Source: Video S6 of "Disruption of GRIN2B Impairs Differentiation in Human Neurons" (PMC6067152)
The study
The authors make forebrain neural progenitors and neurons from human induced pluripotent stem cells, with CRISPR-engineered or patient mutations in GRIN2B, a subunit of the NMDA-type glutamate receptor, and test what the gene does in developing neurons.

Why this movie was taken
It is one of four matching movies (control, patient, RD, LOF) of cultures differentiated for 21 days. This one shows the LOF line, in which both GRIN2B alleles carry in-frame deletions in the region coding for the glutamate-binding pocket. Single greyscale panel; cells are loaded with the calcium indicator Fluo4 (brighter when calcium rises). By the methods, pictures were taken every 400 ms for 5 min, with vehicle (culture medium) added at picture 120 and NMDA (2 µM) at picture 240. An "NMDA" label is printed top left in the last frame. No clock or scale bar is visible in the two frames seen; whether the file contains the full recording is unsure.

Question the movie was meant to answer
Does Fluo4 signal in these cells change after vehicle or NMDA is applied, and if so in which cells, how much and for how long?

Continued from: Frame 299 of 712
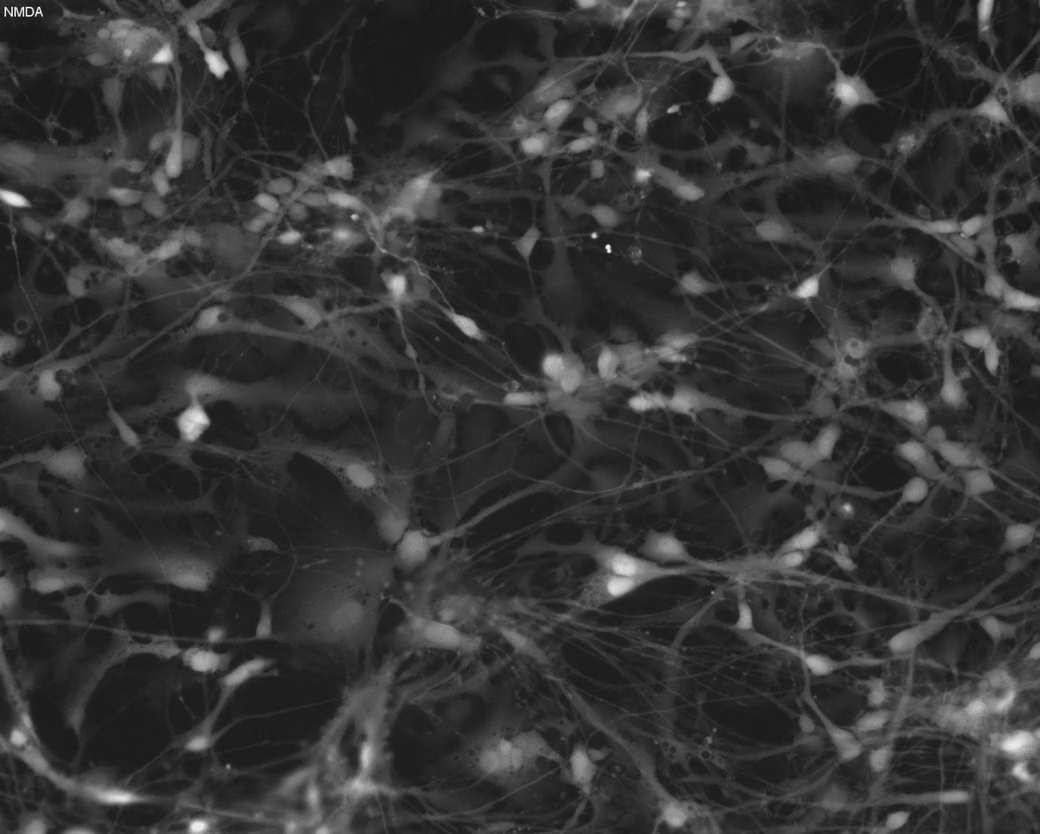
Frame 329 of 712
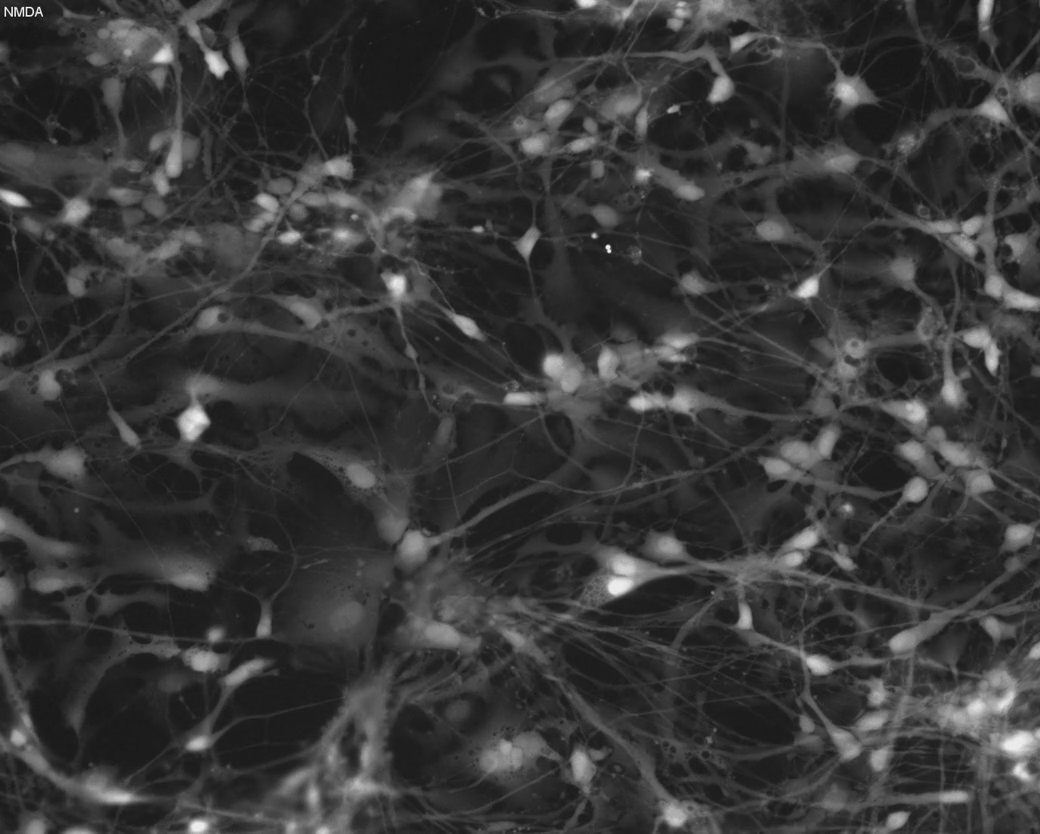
About 36 seconds into NMDA, calcium rises now outweigh clearance, and the collective rise spreads beyond the lower right. About a quarter of all cells gain more than a fifth within these 12 seconds and almost none lose that much. The lower-right neurons climb by nearly another quarter, the upper-right ones gain about a tenth, and the left-hand cells have only begun to move. The lower body of the bright pair where neurites converge brightens towards the top of the display scale.

On top of this smooth rise, single cells still behave individually. The small diamond-shaped neuron, with its descending process, gains nearly half; the tapered neuron at the top right that jumped at both additions rises a third time; and a soma in the left-hand group gives a quick transient. The broad top-right cell that lit up at NMDA addition fades, so its rise lasted roughly half a minute, as long as spontaneous ones. The soma low in the culture keeps clearing, while the scalloped cell beside it is steady and slightly up.

A front moving from one side over tens of seconds fits NMDA spreading slowly through the well, or depolarisation and released glutamate passing between neurons. Either could drive a weak, late response in cells with crippled GluN2B. The movie does not report which channel carries the calcium.

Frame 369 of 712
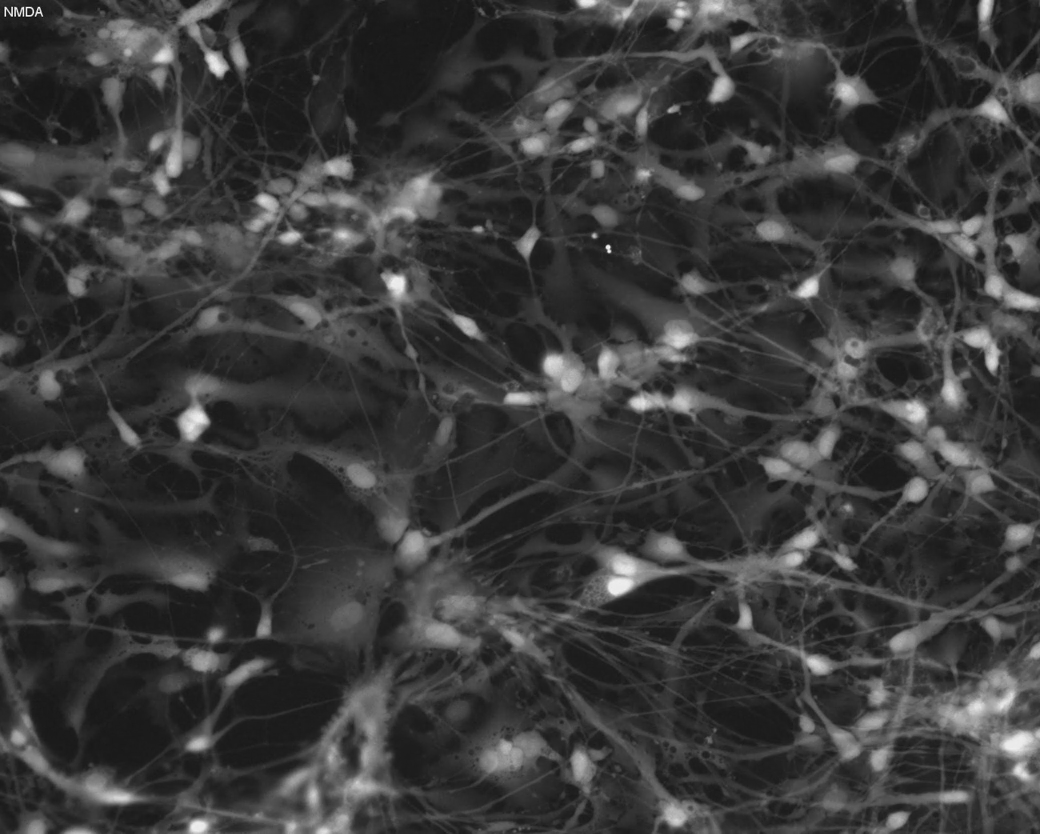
About 52 seconds into NMDA, the culture is raising its calcium together: more than half of the cells gain over a tenth in these 16 seconds and none loses that much. The centre of the rise has moved on. The lower-right neurons are reaching a plateau, while the upper-right and upper-left cells now climb by about an eighth each. The scalloped cell low in the culture and its neighbouring soma turn upward again, so even a cell that had just cleared its calcium joins in.

The clearest single event is the broad cell between the small diamond-shaped neuron and the cluster right of centre. Its wide, slanting process and oval nucleus emerge from about frame 349. This is the same flat cell that lit up and cleared during the vehicle period, so it can fire more than once and does not need NMDA to do so. The broad top-right cell also begins a second rise. Broad shape, repetition and slow onset fit IP3-driven store release in progenitors or glia-like cells, perhaps prompted by transmitter from the neurons around them.

The long delay makes direct receptor opening at the moment of addition an unlikely explanation. Late NMDA arrival, slow depolarisation of weakly responsive neurons and an indirect effect through released glutamate or ATP all remain possible.

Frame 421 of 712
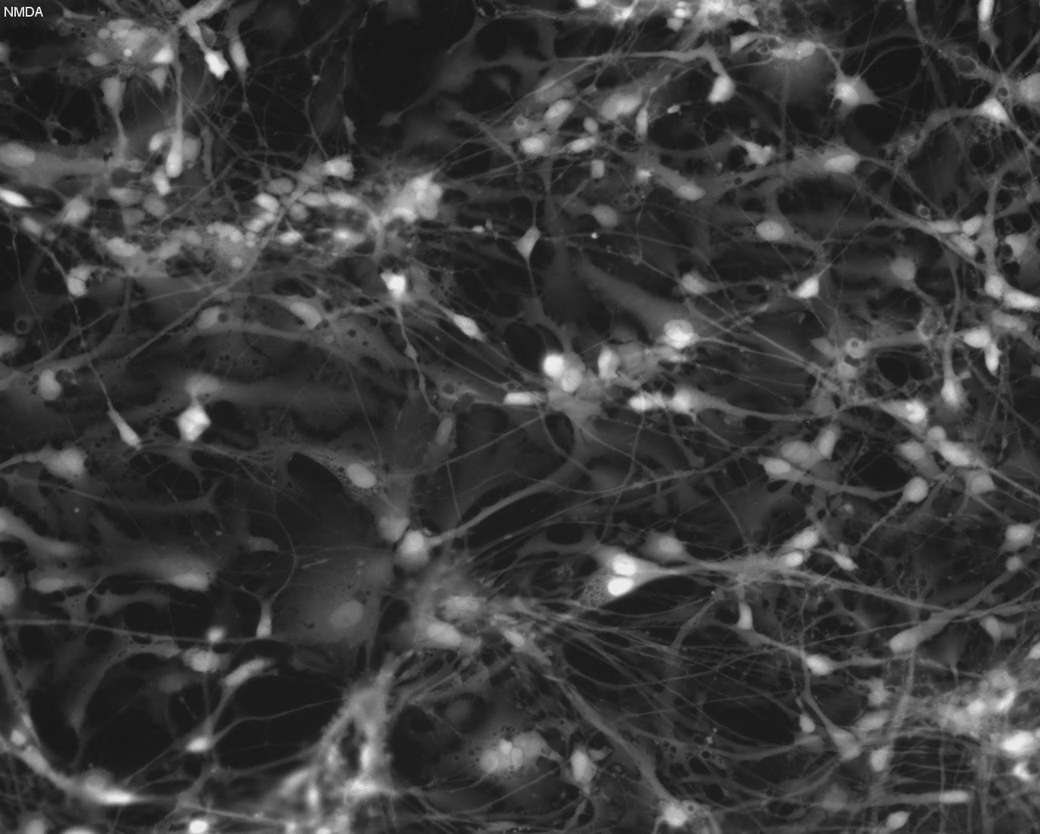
About 72 seconds into NMDA, the collective calcium rise nears its peak: the typical cell now stands about a quarter to a third above its level before NMDA, and more than half of the cells are up by over a fifth. The rise is unequal, from almost nothing in some cells to a near doubling in others, and the lower-left corner barely takes part, so a brighter lamp cannot explain it.

The left side of the culture is the last to join. The irregular cluster stays diffuse until about frame 387, then its small rounded bodies brighten over the next 12 seconds or more. Because neighbouring left-hand cells rise in the same period, this is probably the late end of the shared response, although gap junctions or ATP could sharpen it locally. The broad upper-left cell around its oval nucleus also brightens. The broad top-right cell reaches a second peak, higher than its first.

The broad slanting cell rises to about frame 395 and then holds a slowly falling plateau. Of the paired central somata, one climbs further while its partner slips slightly, so touching cells handle calcium separately.

In the matching control the typical cell gained far more, and mostly within seconds. Damaged GluN2B fits a small, slow response; remaining agonist sites on other GluN2 subunits, or indirect excitation, could carry it.

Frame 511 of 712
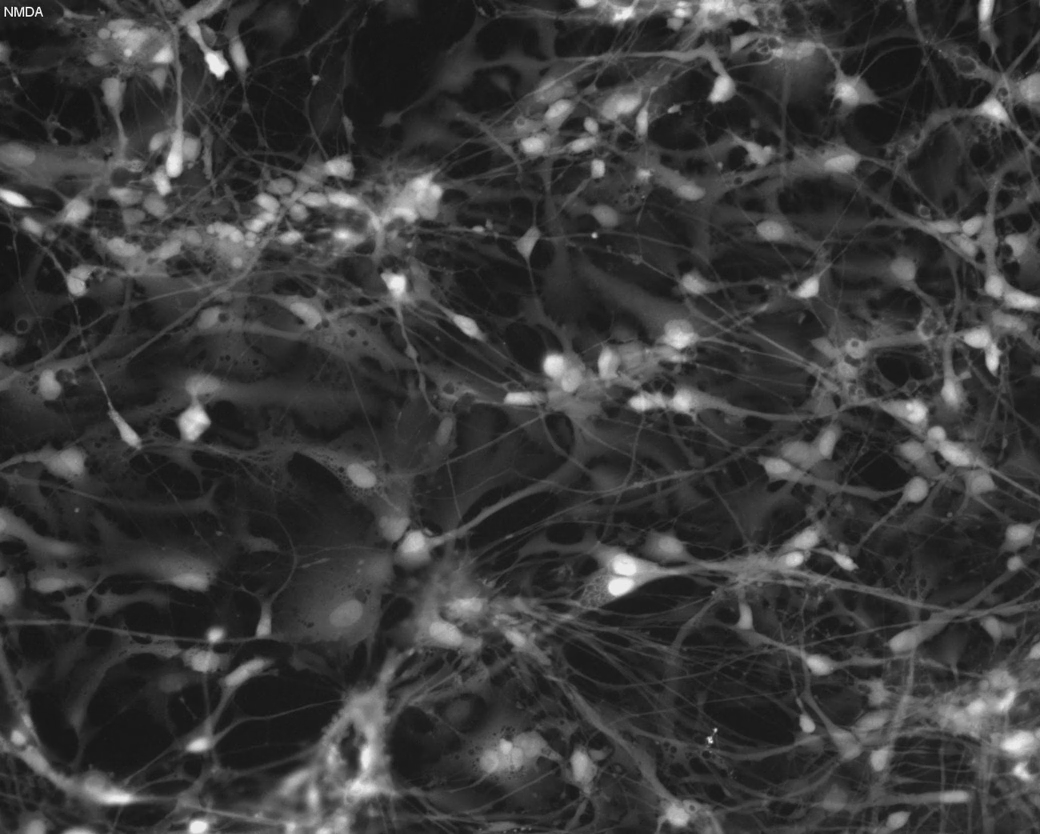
About 108 seconds into NMDA, the culture sits on a raised calcium plateau. The typical cell peaks near frame 450, about 85 seconds after NMDA, and then holds within a few percent, still roughly a quarter to a third above its level before the drug. A plateau means entry and removal have come into balance at a higher level: some pathway keeps letting calcium in, and pumps and exchangers match it.

A few cells still go their own way. The soma low in the culture rises again, regaining its early brightness. The broad slanting cell below the small diamond-shaped neuron declines slowly and smoothly, keeping most of its rise throughout, which fits store release sustained by store-operated entry in a progenitor or glia-like cell. The left cluster peaks and then falls slightly, and one of the paired central somata dims a little.

The lower of the two bright bodies where neurites converge looks perfectly constant, but it has reached the white limit of the display or of the dye, so it cannot report a further rise. Its steadiness is not evidence of steady calcium.

No cell shows runaway overload. That is compatible with weak NMDA receptor entry, as damaged GluN2B would give, although a late or indirect drive could produce the same modest plateau.

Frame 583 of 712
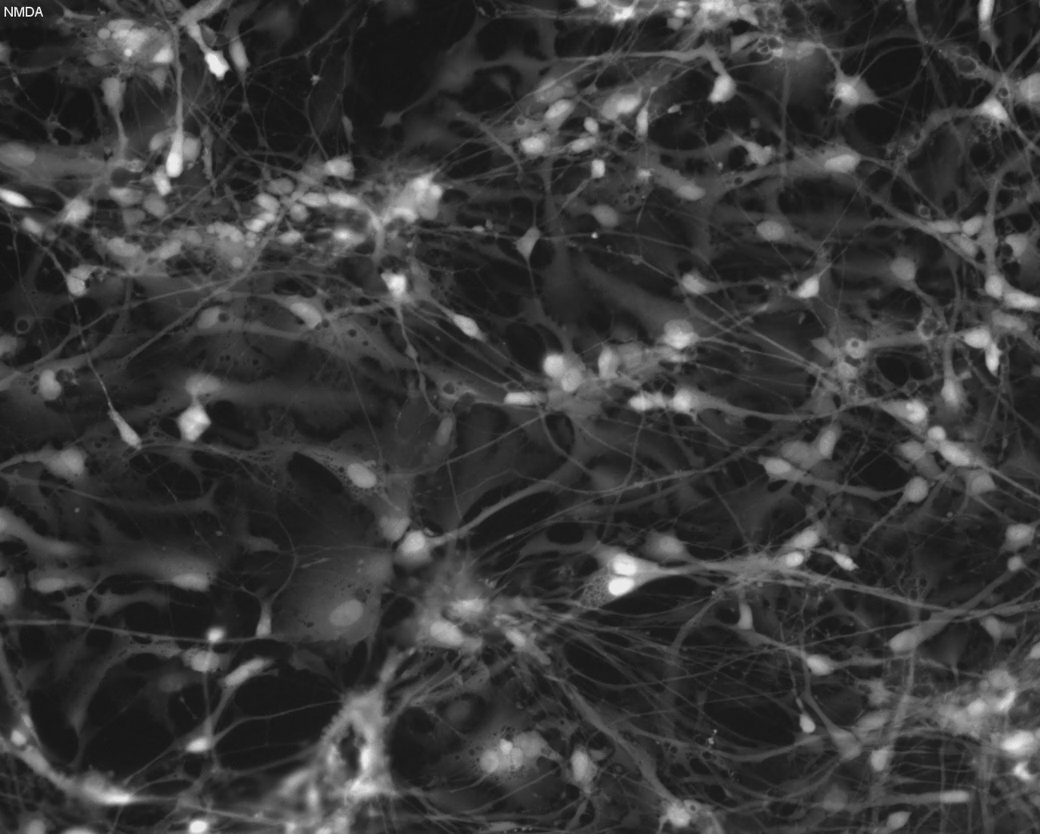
About 137 seconds into NMDA, the culture holds its raised calcium and is drifting down very slowly: the typical cell loses about 3% in these 29 seconds and stays roughly a quarter above its level before NMDA. Nearly every cell declines at a similar gentle pace, so slow clearance, receptor desensitisation and fading dye are all possible, and the movie cannot separate them. No new transient appears. The broad slanting cell below the small diamond-shaped neuron falls smoothly and still keeps more than half of its rise.

The bright pair where neurites converge stays constant at the top of the display scale. Both oval bodies sit within one bubbly-looking outline, which could suggest two nuclei in one cell. However, early in the movie one faded while the other stayed level, and later the second brightened alone, so they are probably two cells lying together.

The absence of fresh single-cell events is itself a change. Cells sitting on a raised plateau may have less stored calcium to release, or the standing signal may hide small transients.

The response of this line to NMDA is therefore late, modest and long-lasting rather than missing. Damaged GluN2B fits the missing fast phase, but not by itself the reason for the later one.

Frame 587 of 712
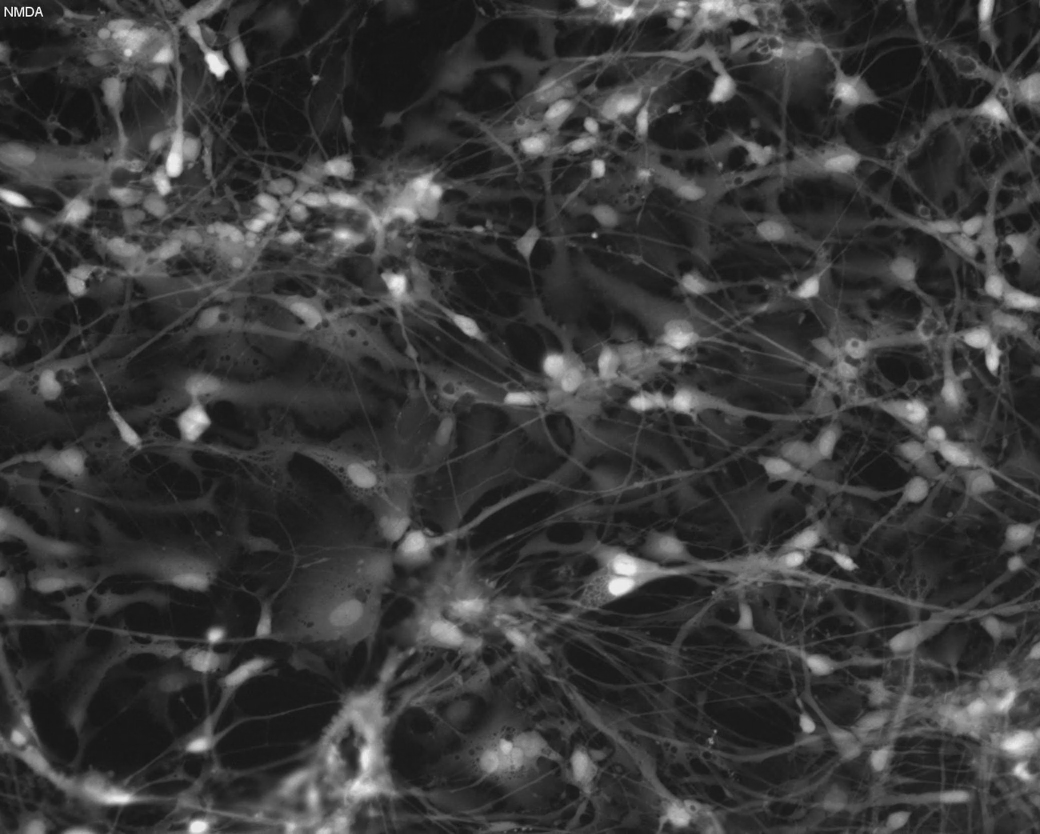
The culture holds its calcium essentially unchanged over these 1.6 seconds, about 139 seconds into NMDA. The paired central somata, the bright bodies where neurites converge and the small diamond-shaped neuron all keep their Fluo4 level, and the broad slanting cell shows no clear new rise or fall. A white band that crosses the whole field for a single picture is a recording fault, because it cuts straight across unrelated cells and leaves their signal unaltered afterwards.

Holding a steady level means calcium entry, release and removal are roughly balanced in each cell, at least within what Fluo4 can resolve. Here that balance is struck above the level before NMDA. So short an interval adds little about GluN2B: slow transients here take many seconds to develop, so their absence now does not mean they have stopped. The slow, modest rise that led here remains unexplained between weak receptors, late arrival of the drug and indirect excitation.

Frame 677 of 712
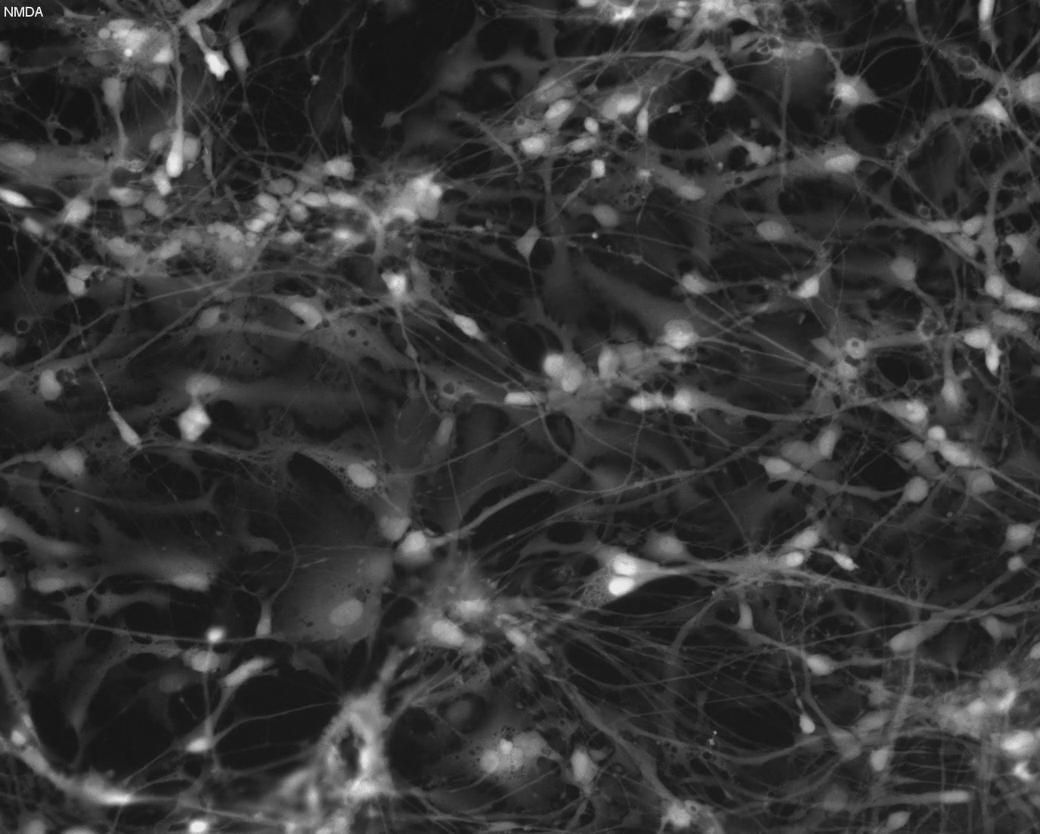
The culture stays on its raised plateau, now about 175 seconds into NMDA, with only a slow, shared decline: the typical cell loses about 4% in 36 seconds and still stands above its level before NMDA. The paired central somata, the small diamond-shaped neuron and the broad slanting cell all drift down smoothly, without new transients or a progressive overload.

Spontaneous activity itself has stopped at this resolution: before any drug, dozens of cells per minute rose by a third within a few seconds, and here none does. Such events were already fewer in the last part of the vehicle period, so NMDA need not be the only cause. Raised resting calcium could inactivate voltage-gated channels and leave stores less able to release; equally, early activity may have been provoked by handling or light, or fading dye may hide small rises.

A uniform slow fall in every cell is what bleaching or dye leakage would give, so it cannot be read with confidence as calcium removal. What the plateau does show is that any NMDA-driven entry is small enough for pumps and exchangers to match for minutes.

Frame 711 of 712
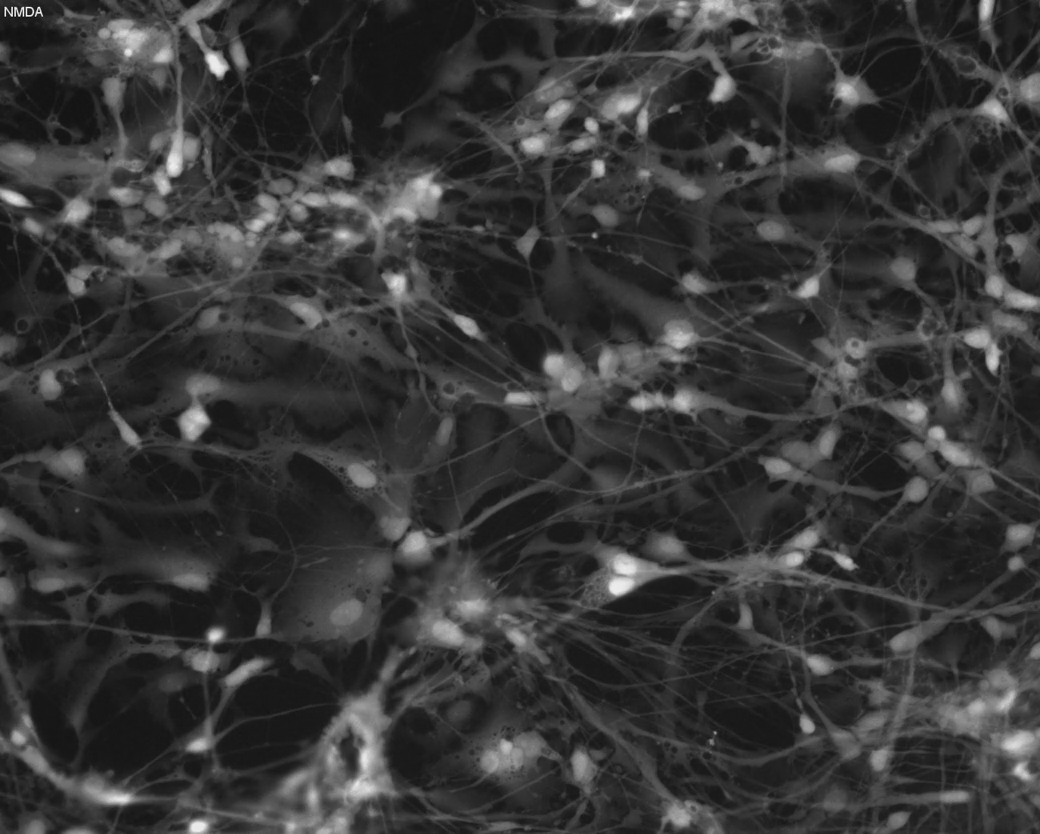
The culture ends on a slowly sinking plateau, about 188 seconds into NMDA: neurons, including the paired central somata and the small diamond-shaped one, lose only about 2% over these 14 seconds and no cell gives a transient. The typical cell is still some 15 to 20% above its level before NMDA.

Across the movie, vehicle brought scattered single-cell rises, and NMDA brought no fast response but a slow collective one. It began at the lower right some 15 to 20 seconds after the addition, crossed the culture over the next half minute or more, peaked at about 85 seconds and lasted to the end. The matching control cells nearly doubled their signal within 2 seconds, so dose, magnesium and expression at this stage allow a fast response when GluN2B is intact.

A missing fast phase fits GluN2B that cannot bind agonist well. In other work, many agonist-site mutations also lower the number of receptors at the surface, but not all do: one with a roughly 2000-fold loss of glutamate potency still reaches it (PMC8260228). The late phase could come from other GluN2 subunits, slow depolarisation, released glutamate or late arrival of the drug, and an NMDA receptor blocker would be needed to tell whether the receptor is involved at all.

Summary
Calcium stays low in these young human neurons and glia-like cells because pumps and exchangers oppose entry through channels and release from stores. NMDA receptors are one entry route, and this line's deletions should weaken GluN2B's glutamate site.

Before any addition (0–47 s), separate cells raised calcium spontaneously, including the low soma, its scalloped neighbour and the spindle-shaped neuron. At vehicle (about 48 s) about 4% of cells jumped together; others followed one by one to about 70 s, and many cleared by 95 s. At NMDA (about 96 s) about 7% of cells jumped, but the typical cell did not change. From about 110–115 s the neurons at the lower right began a smooth rise, which then crossed the culture, reaching the left side last, at about 150–165 s. The typical cell peaked near 180 s and then declined slowly, staying above its earlier level to the end (284 s). Fast single-cell transients stopped after about 170 s.

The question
Yes, partly to both. Vehicle coincided with scattered rises (frames 121–177), including an upper-right tapered neuron that more than doubled and cleared within half a minute, one paired central soma and, later, a broad flat cell. The typical cell changed by less than a tenth.

NMDA gave no immediate collective response: the typical cell was flat or slightly down at 2 s and 20 s. A delayed collective rise followed. Its half-way point came at about 45 s in the typical responding cell (28–58 s for most), and its peak, at about 85 s, was roughly a quarter to a third above the level before NMDA, with well over half of the cells up by more than a fifth. It lasted to the end of the recording. Total light from whole regions rose, cells differed greatly and the lower-left corner barely changed, so focus or lamp drift is an unlikely cause. In the matching control the typical cell gained about 85% within 2 s and more than 150% by about 25 s, and the patient and RD cultures also rose within a few seconds. The missing fast phase fits damaged GluN2B; low dose, magnesium block and immature expression are unlikely explanations, because control cells respond under the same stated conditions, although each movie shows only one field. The movie does not show that NMDA receptors carry the late rise.

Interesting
The delayed rise swept across the culture from the lower right, whereas the other three cultures responded almost everywhere at once. It could be NMDA arriving slowly in this well, weakened receptors depolarising neurons slowly, or glutamate or ATP passed between cells. The rise and its order are clear; the cause is a guess. Repeating it with rapid perfusion, a visible tracer dye, and the blockers AP5, TTX and P2 antagonists would separate these.

Broad, probably progenitor or glia-like cells fired more than once. The slanting cell rose during vehicle and again after NMDA, the second time with a plateau that was never fully cleared, and the broad top-right cell rose at NMDA and again later. This could be IP3-driven store release maintained by store-operated entry. The repetition is clear, but cell type and mechanism are guesses. Post-hoc staining for SOX2, GFAP and MAP2, with store depletion or an Orai blocker, would test this.

Spontaneous transients were common early, fewer just before NMDA and absent on the late plateau. Raised resting calcium, recovery from handling, slow store refilling or fading dye might explain this. The decline is fairly certain, its cause unknown. Longer recordings without additions, at several light doses and ending with ionomycin, would help, and would also show which of the brightest cells had reached the limit of the dye or display.

